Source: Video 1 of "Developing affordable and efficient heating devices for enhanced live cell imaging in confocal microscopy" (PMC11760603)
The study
The authors build two low-cost heaters for a confocal microscope stage, an aluminum heat plate and a wireless mini-heater, and test them by filming living Arabidopsis thaliana cells during heating.

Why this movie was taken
It tests the heat plate on a living seedling. The plant carries YFP fused to the heat shock protein AtHSP70-4, driven by that gene's own promoter (line #13, made in the hsp70-4-2 mutant). Green is the YFP channel. The view is the cotyledon epidermis, including pavement cells, in a seedling mounted in water under a coverslip. Heating is continuous; the plate is set to 52.2°C, which from separate calibration brings the sample to about 36°C after roughly 25 min. Single panel, 19 frames, 5 min apart, printed clock 0 to 90 min. 40× objective. The matching figure gives a 100 µm scale bar; the length of the bar in the movie itself is not stated, so treat scale as unsure.

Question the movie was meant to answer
Does the YFP-AtHSP70-4 signal in cotyledon epidermal cells change during heating on the plate, and if so, when and where in the cells?

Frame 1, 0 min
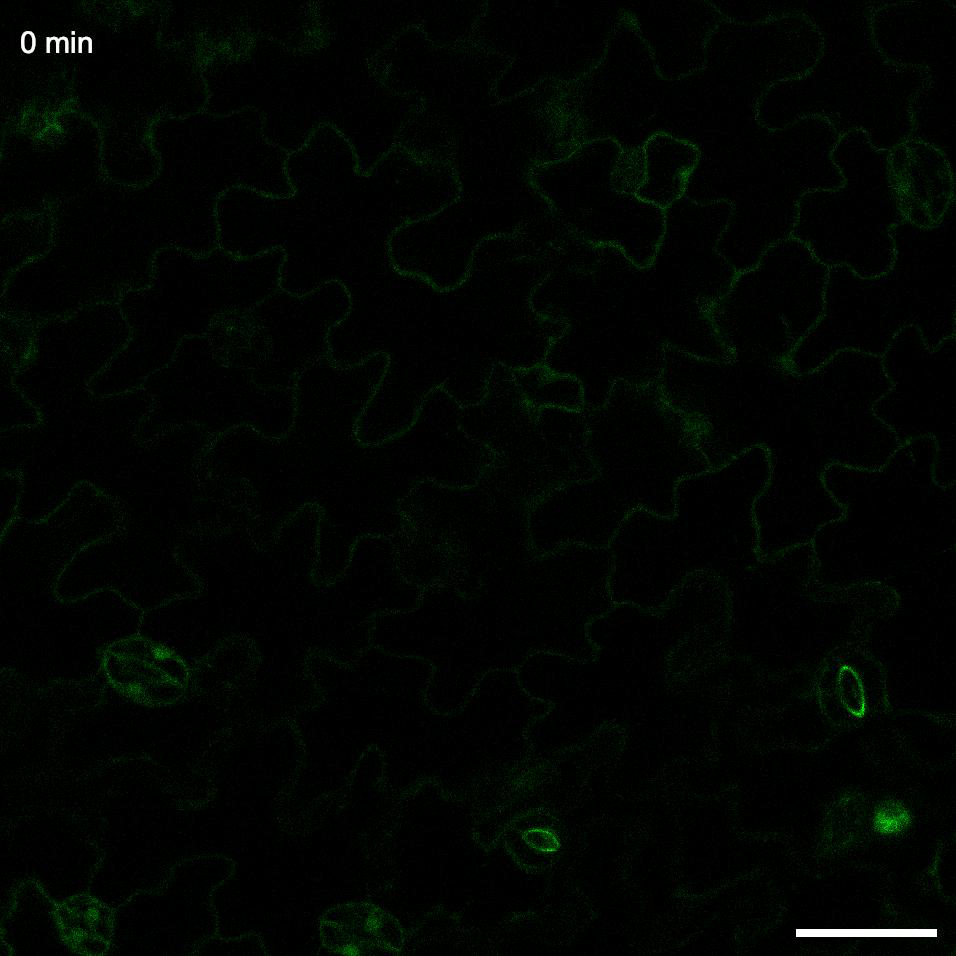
The cotyledon epidermis is a sheet of interlocking, jigsaw-shaped pavement cells with stomata, each a pair of guard cells around a pore. In a mature pavement cell a large vacuole presses the cytoplasm into a thin layer against the wall. HSP70-4 is known as a cytosolic and nuclear chaperone that uses ATP to bind and release unfolded proteins, limiting aggregation and helping them refold. In the usual model, heat-damaged proteins draw HSP70 and HSP90 away from HSFA1 transcription factors, which then switch on heat shock genes. Because the native promoter drives YFP-HSP70-4, warming could raise its amount through new synthesis or move existing protein within the cell.

At 0 min the tissue is close to its unheated baseline. Pavement cells carry only a faint peripheral line, as expected for a little cytosolic chaperone around a dark vacuole, and neighbours' cytoplasm cannot be separated across the shared wall. Some small cells, perhaps stomatal-lineage, and several guard cells are brighter, probably because they have more cytoplasm per area; rounded spots in guard cells could be nuclei or chloroplast autofluorescence. The sharp rings at two pores are probably autofluorescent cuticular ledges, so they should not be counted as chaperone. One bright rounded body near a stoma remains unidentified.

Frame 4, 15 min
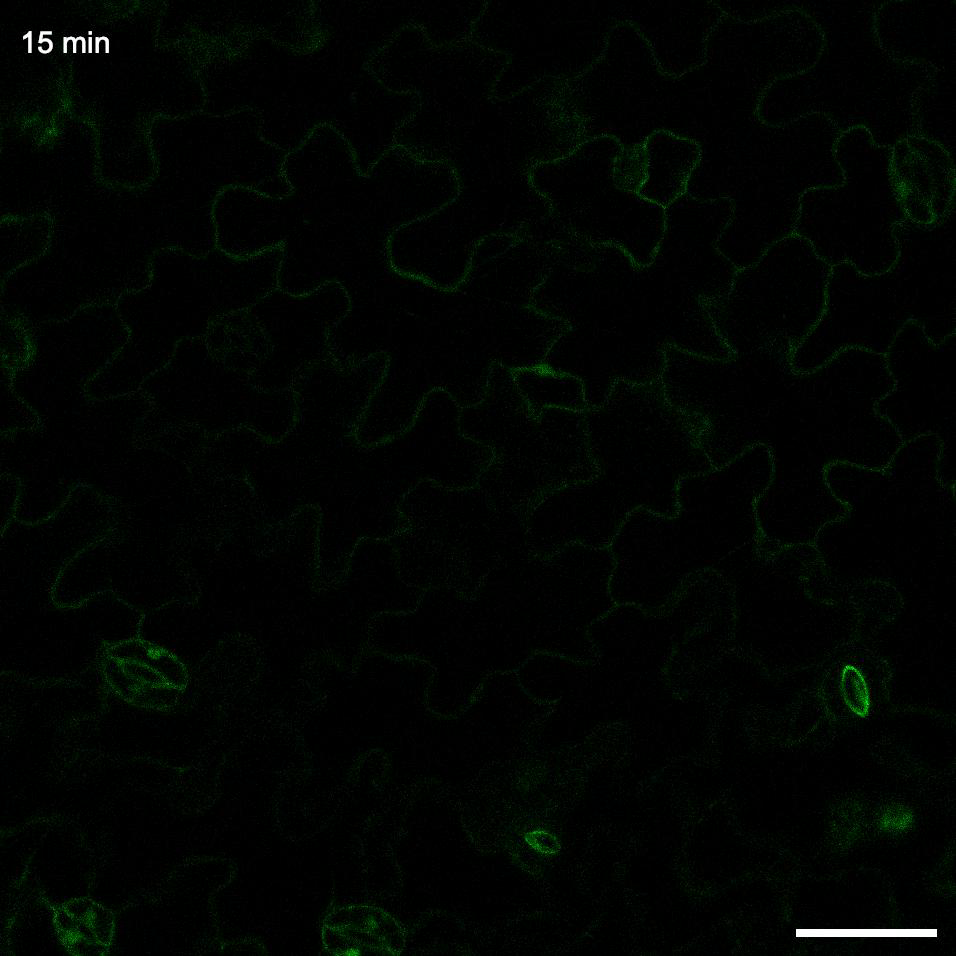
The epidermis as a whole has not visibly accumulated more YFP-HSP70-4 during the first 15 min. Most pavement cells keep the same faint peripheral cytoplasm, and guard cells stay brighter than they are without a clear gain.

This lag makes sense: by the separate calibration, the sample is still warming toward about 36°C. Even if HSFA1 factors are already being released, which this movie cannot show, cells must transcribe and translate the fusion, and its YFP must then mature, before new chaperone becomes visible. Moving existing protein would need none of these steps. One small four-sided cell does change: a diffuse patch at its wall becomes a compact spot, nearly twice as bright by 10 min, and the spot holds at 15 min. It could be a nucleus or a pool of cytoplasm shifting into the optical section, or existing chaperone gathering; one cell cannot decide between these, and no other cell gains a clear nuclear signal or granules.

Diffuse patches along some pavement cell edges change shape, probably through cytoplasmic movement or slight focus drift. The unidentified round body is dimmer now but fluctuated earlier, so this is not evidence of chaperone loss.

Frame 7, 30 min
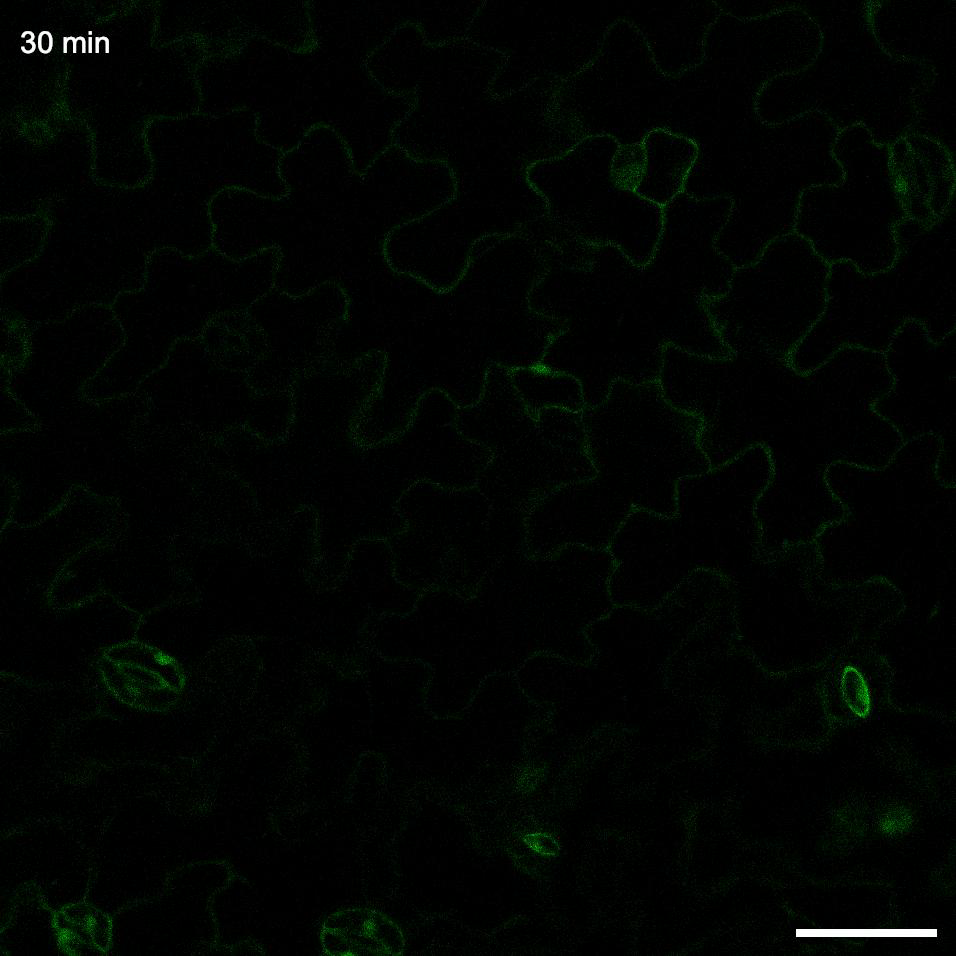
Most of the epidermis still shows no clear gain in YFP-HSP70-4. Pavement cells keep only their thin, faint peripheral cytoplasm, and guard cells stay modestly brighter. By the separate calibration, the sample reached about 36°C only around 25 min, so cells may have had just minutes at full heat. Transcription may already be rising unseen, since newly made fusion appears only after translation and YFP maturation.

One place may be ahead of the rest. The small, probably stomatal-lineage cell brightens step by step at 20, 25 and 30 min, mostly toward one end, where its signal has about doubled since 15 min, while the pavement cytoplasm around it is flat. This could be early chaperone accumulation in a cytoplasm-rich cell; a nucleus or dense cytoplasm moving into the optical section would look the same. The guard cell spots show no such trend once their peak brightness is compared.

Small cytoplasmic thickenings along pavement cell edges appear at different places from frame to frame, probably carried by streaming. The cells keep their lobed outlines and peripheral cytoplasm, with no sign of collapse, so lack of signal gain is not explained by obvious heat damage.

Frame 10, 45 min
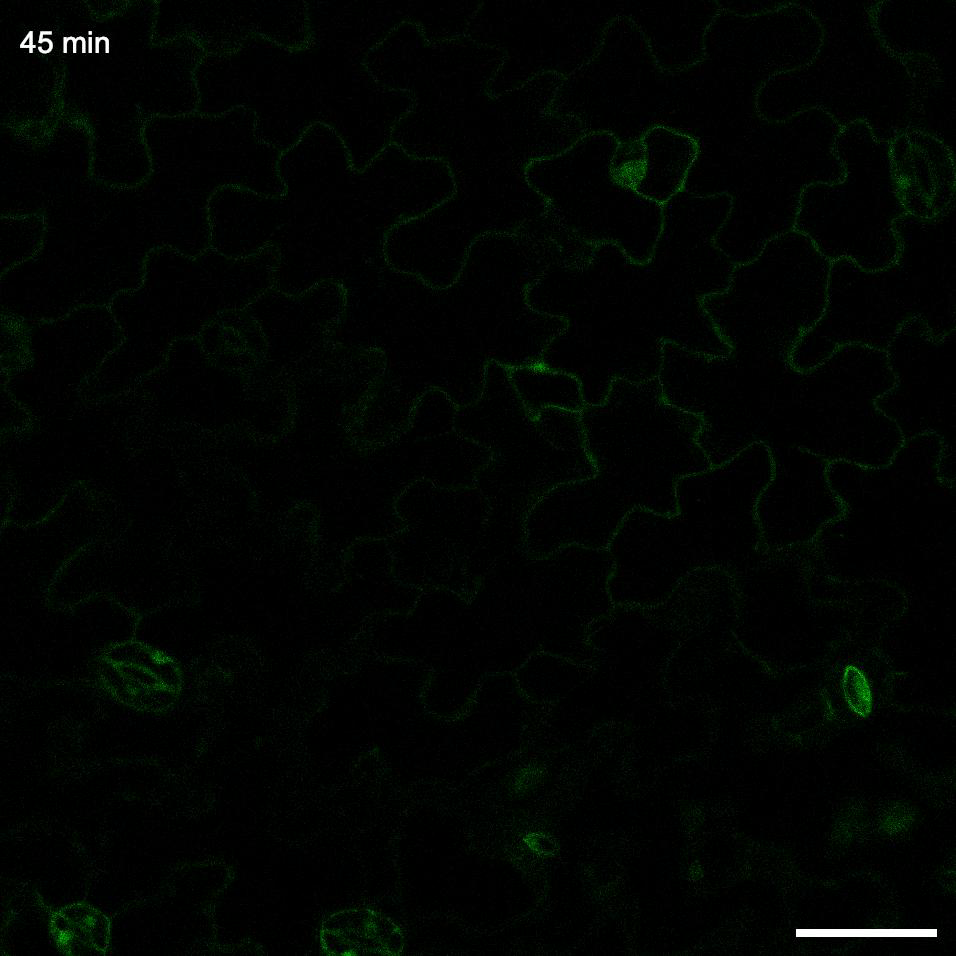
Most of the epidermis still shows no sustained rise in YFP-HSP70-4 about 20 min after the sample should have reached roughly 36°C. Most pavement cells keep a thin, faint line of peripheral cytoplasm without a new nuclear signal or granules, and guard cells are no brighter than at 30 min. Pavement cells on one side of the field look slightly brighter than at the start, but cells elsewhere are unchanged, so a tilting focal plane explains this as well as early synthesis.

The small, probably stomatal-lineage cell is the exception. It keeps brightening at 35, 40 and 45 min, and the gain now sits in a compact region at one end, about 1.8 times its 30 min level. It could be the nucleus with dense cytoplasm around it. Because the rise has run through several frames and persists even at 40 min, when focus moves, early chaperone accumulation in this one cell is now more likely, though a gradual change of optical slice is not excluded.

At 40 min, pavement cell outlines faded while sharp rings appeared at other stomatal pores, then both changes largely reversed by 45 min. That fits a brief focus shift toward the outer surface and supports the cuticular-ledge reading. The unidentified round body also vanished and returned faintly, so its brightness probably depends on focus.

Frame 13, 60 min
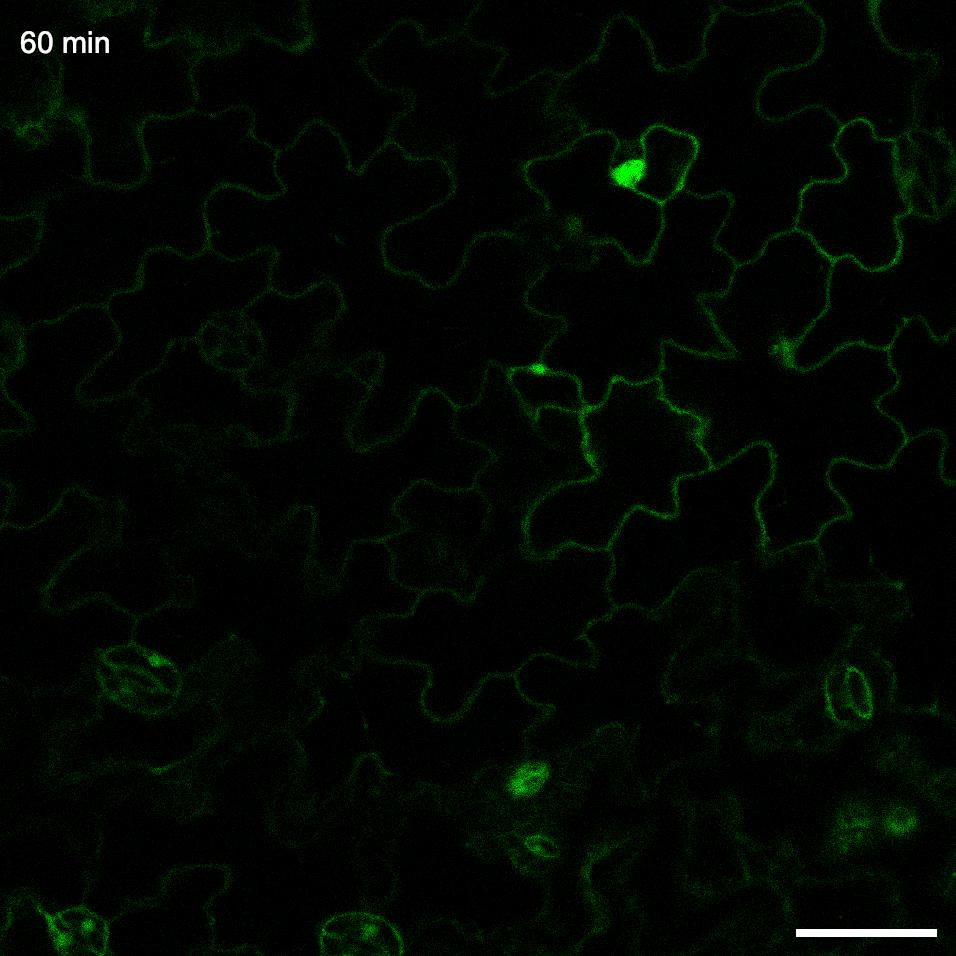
The epidermis is now accumulating YFP-HSP70-4 across the tissue, the first general gain in the movie. The signal builds at 50, 55 and 60 min in the peripheral cytoplasm of pavement cells throughout the field, in another small compact cell or young stoma, and more steeply in the small, probably stomatal-lineage cell that was already brightening. The rise begins roughly 25 min after the calibrated arrival at 36°C, a plausible delay for transcription, translation and YFP maturation; in Arabidopsis roots, a heat-inducible HSP17.6 reporter was seen rising soon after a 1 h treatment at 37°C ended (PMC9012957). Simple redistribution fits less well, since the small cell's compact region and the pavement cell edges brighten together. A focus change may contribute but is unlikely to explain the steady climb in separate cells, and the two bright pore rings, probably autofluorescent ledges, do not climb with it, which argues against a brighter laser or detector.

The response is uneven: by 60 min pavement cell cytoplasm ranges from about 1.3 times to more than 3 times its earlier level. Mature guard cells lag, with small gains in some stomata and almost none in others. The small cell's compact region keeps its place as it brightens, so it was probably real structure at 45 min, either nucleus or dense cytoplasm. A thickening at one pavement cell lobe could likewise be a nucleus or pooled cytoplasm.

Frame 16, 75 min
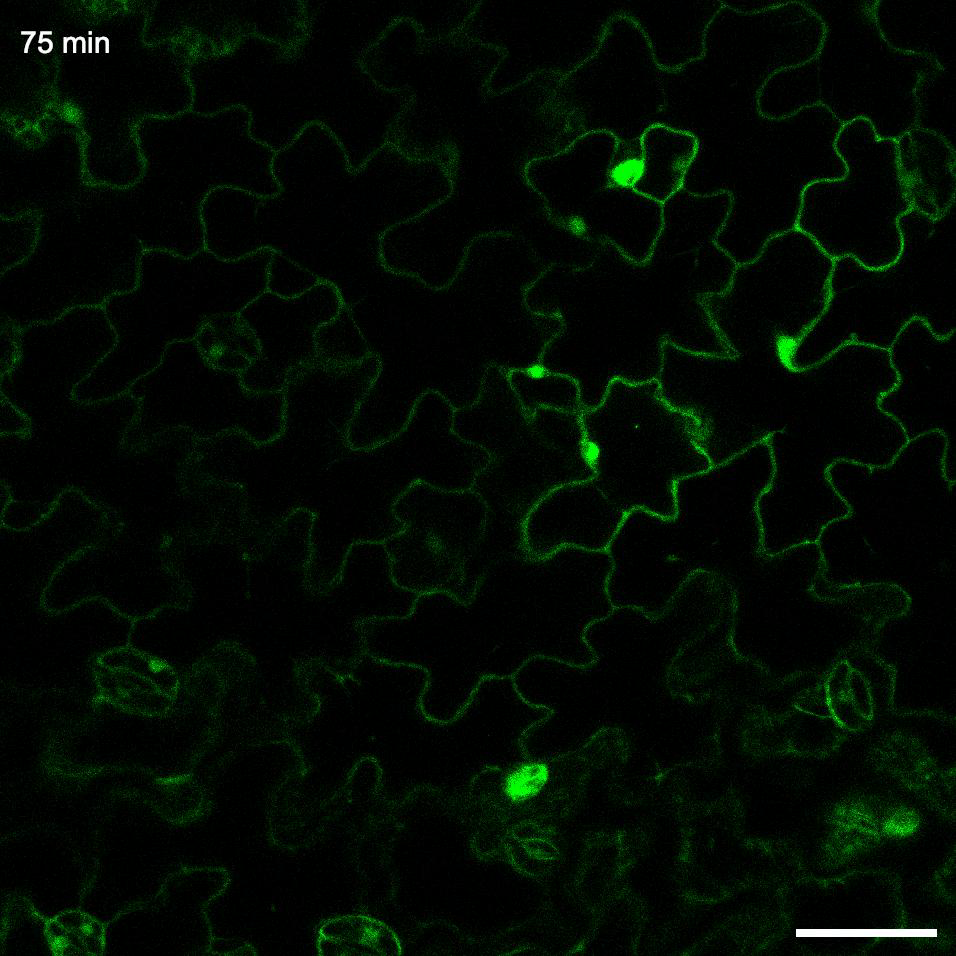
The epidermis keeps accumulating YFP-HSP70-4. Pavement cell cytoplasm brightens through 65, 70 and 75 min, and by 75 min even weak responders carry about twice their pre-rise signal and the strongest five to six times, which fits continued synthesis of the fusion while heat persists. The gain is graded between cells rather than confined to some of them.

The new feature is compact, smooth-edged bodies, most against the walls of pavement cells. One rounds up along a pavement cell's edge between 65 and 70 min. Another appears at the lobe that was thickened at 60 min, but the thickening nearly disappears at 65 min before a sharp body fills the place at 70 and 75 min, so it may have moved into the optical section. A third, only a blurred patch at 60 min, sharpens at 75 min. They are probably nuclei pressed aside by the vacuole, since heat shock proteins are reported to move into nuclei under stress (PMC3546657). Without a nuclear marker, pooled cytoplasm remains possible. A nucleus also fills more of the optical section than thin cytoplasm, so brightness alone does not prove enrichment.

The small compact cell or young stoma dips at 65 min, then jumps by 75 min as surrounding outlines sharpen, so focus probably adds to its gain. Mature guard cells have now joined: their peripheral cytoplasm and compact spots brighten in all the stomata in view, from about 1.3 to 2.6 times the earlier level, so they respond later or less strongly than most pavement cells rather than not at all.

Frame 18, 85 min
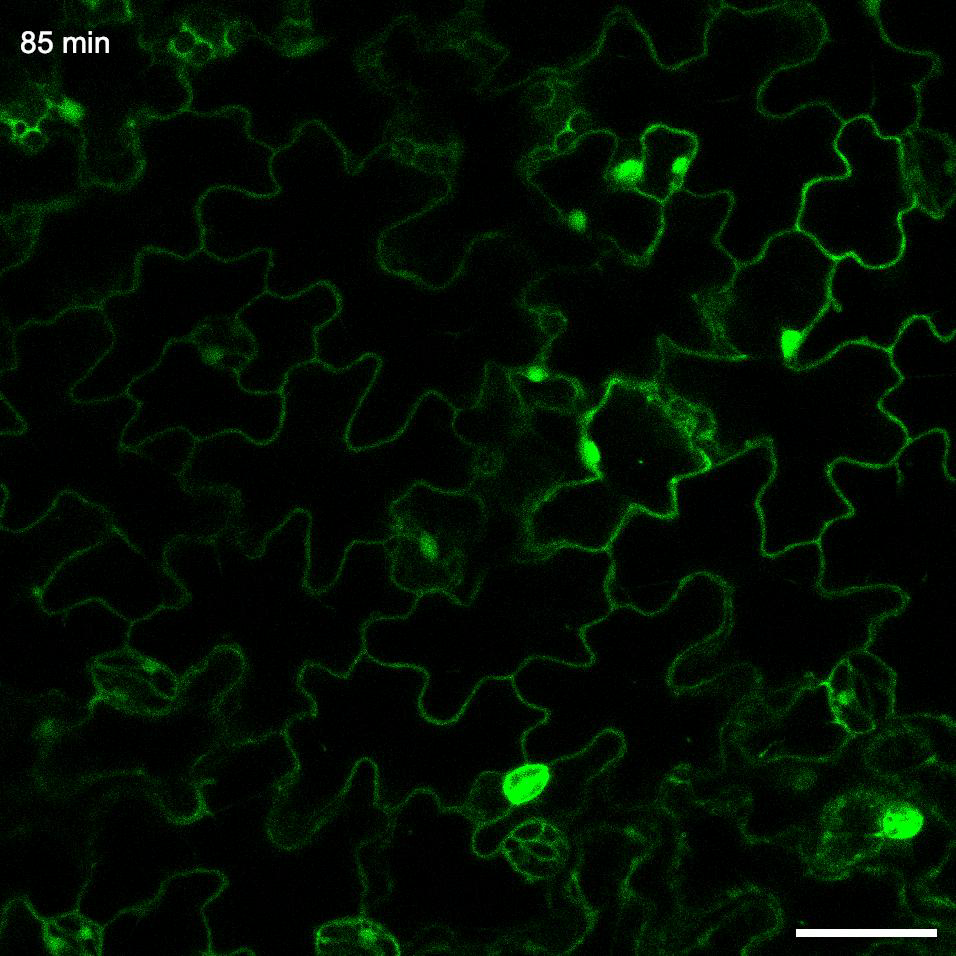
The epidermis is still adding YFP-HSP70-4: pavement cell cytoplasm gains roughly 15% from 75 to 80 min, including in many of the brightest cells, and more again by 85 min. The last step is harder to read, because the optical section also moves inward in places. At 85 min, the stoma beside the bright young stoma or compact cell shows complete guard cell outlines and a cytoplasmic bridge where pore ledges had dominated, and many outlines sharpen together, which fits focus better than a burst of translation. Small dark discs rimmed by signal, faintly visible earlier, become clear at several sites from 80 to 85 min; they are probably plastids in deeper cytoplasm, which a cytosolic chaperone would outline but not enter.

Compact bodies, probably nuclei, continue to emerge. One in a small cell builds through 80 and 85 min while the body next to it dims. In another cell a faint body already present at 75 min strengthens at 80 min and becomes sharp at 85 min, so its final jump may be partly focus. Two compact cells also fill strongly, with dark inclusions that could be plastids or vacuoles; one of them is the round body left unidentified since the start, now readable as a cell or its nucleus. A guard cell's central spot, probably its nucleus, also brightens. Pavement cells show no clear plateau yet.

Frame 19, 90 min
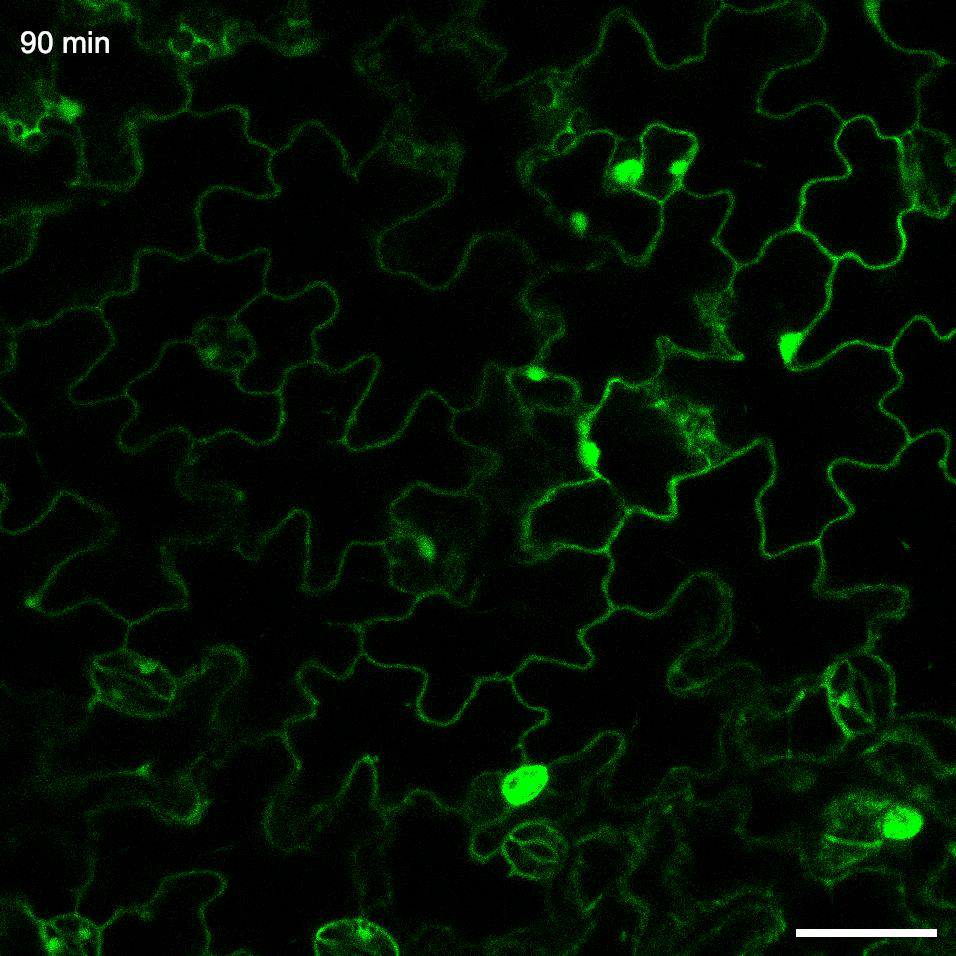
The epidermis ends the run holding its raised YFP-HSP70-4, with little further gain. Pavement cell cytoplasm is only about 5% brighter than at 85 min, a much smaller step than the two before, so synthesis may be nearing balance with turnover and bleaching, though five minutes is too short to establish a plateau and the earlier inward focus shift may have exaggerated the previous step. The two strongest compact cells and several of the wall-side bodies, probably nuclei, are partly at display saturation, so further gain there would be hidden.

Mature guard cells carry clearly more signal than before the rise, about 1.5 to 3.5 times depending on the stoma, in peripheral cytoplasm and in compact spots that are probably nuclei. Focus contributes in some: the stoma beside one compact cell loses the bridge seen at 85 min and shows smoother pore-lining outlines. A thin strand now crosses the dark interior of a cell beside a stoma, probably cytoplasm spanning the vacuole.

Overall, the tissue-wide rise began around 50 min, about 4- to 5-fold in pavement cytoplasm by the end, in cytoplasm and probable nuclei, unevenly between cells, which remain intact. Delayed heat-induced synthesis fits best, but without an unheated control in this movie, heat is not proven as the cause.

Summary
The epidermis behaves like a tissue making a cytosolic and nuclear chaperone after a delay. In other work, heat-damaged proteins draw HSP70 and HSP90 away from HSFA1 factors, which then switch on heat shock genes; the native promoter makes YFP-HSP70-4 a readout of the resulting protein. From 0 to 45 min, most pavement cells kept only a faint layer of peripheral cytoplasm around the vacuole, although calibration puts the sample near 36°C by about 25 min. One small, probably stomatal-lineage cell brightened steadily from about 20–30 min, ahead of the rest. From 50 min, YFP-HSP70-4 rose in pavement cells across the field, by differing amounts. By 75 min compact bodies, mostly wall-side and probably nuclei, stood out, and mature guard cells had joined with a later or smaller rise. Gain continued to 85 min, when the focal plane also shifted inward in places, and was only about 5% in the last step, so a plateau is uncertain. Pavement cells kept their lobed outlines throughout, with no visible collapse.

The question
Yes, YFP-HSP70-4 signal increases during heating, about 4- to 5-fold in pavement cell cytoplasm. The 0, 30 and 45 min frames show little change outside one or two small cells; 50, 55 and 60 min show the tissue-wide onset; 75 and 90 min show the clearest gain. It lies in peripheral cytoplasm, in compact bodies that are probably nuclei, in guard cells, and throughout some small cells. The two bright pore rings, probably autofluorescent ledges, did not climb with the cells from 50 to 80 min, which argues against a change in laser or detector. The movie answers when clearly to within about 5–10 min, but where only partly, because there is no nuclear marker and focus varies. It does not prove cause: without an unheated, equally imaged control, mounting, low oxygen or laser exposure could contribute, and sample temperature was not measured here.

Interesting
Small compact cells end far brighter than neighbouring mature guard cells, and one small cell began brightening about 20–30 min before the general rise. Young stomatal-lineage cells may induce more chaperone, or sooner, or simply contain more cytoplasm per optical section. I am fairly sure of the difference and unsure of its cause. A lineage marker, z-stacks and a constitutive cytosolic reference protein would separate these.

Pavement cells respond unequally: at 60 min some have more than tripled while others have gained about a third. This could reflect cell age, ploidy or a local heat gradient, but a tilted focal plane is a serious alternative. Repeats with rotated samples, z-stacks and ploidy estimates from nuclear size would help.

Compact bodies become brighter than adjacent cytoplasm, most clearly from 75 min. In the study's companion hypocotyl movie the same fusion marks rounded bodies within elongated cells, which supports the nuclear reading. If they are nuclei, HSP70-4 may be entering or being retained there; greater thickness could also explain it. I am fairly sure of the bodies, less of enrichment. A nuclear marker with a free-YFP control would test this, and cycloheximide would separate import from synthesis.

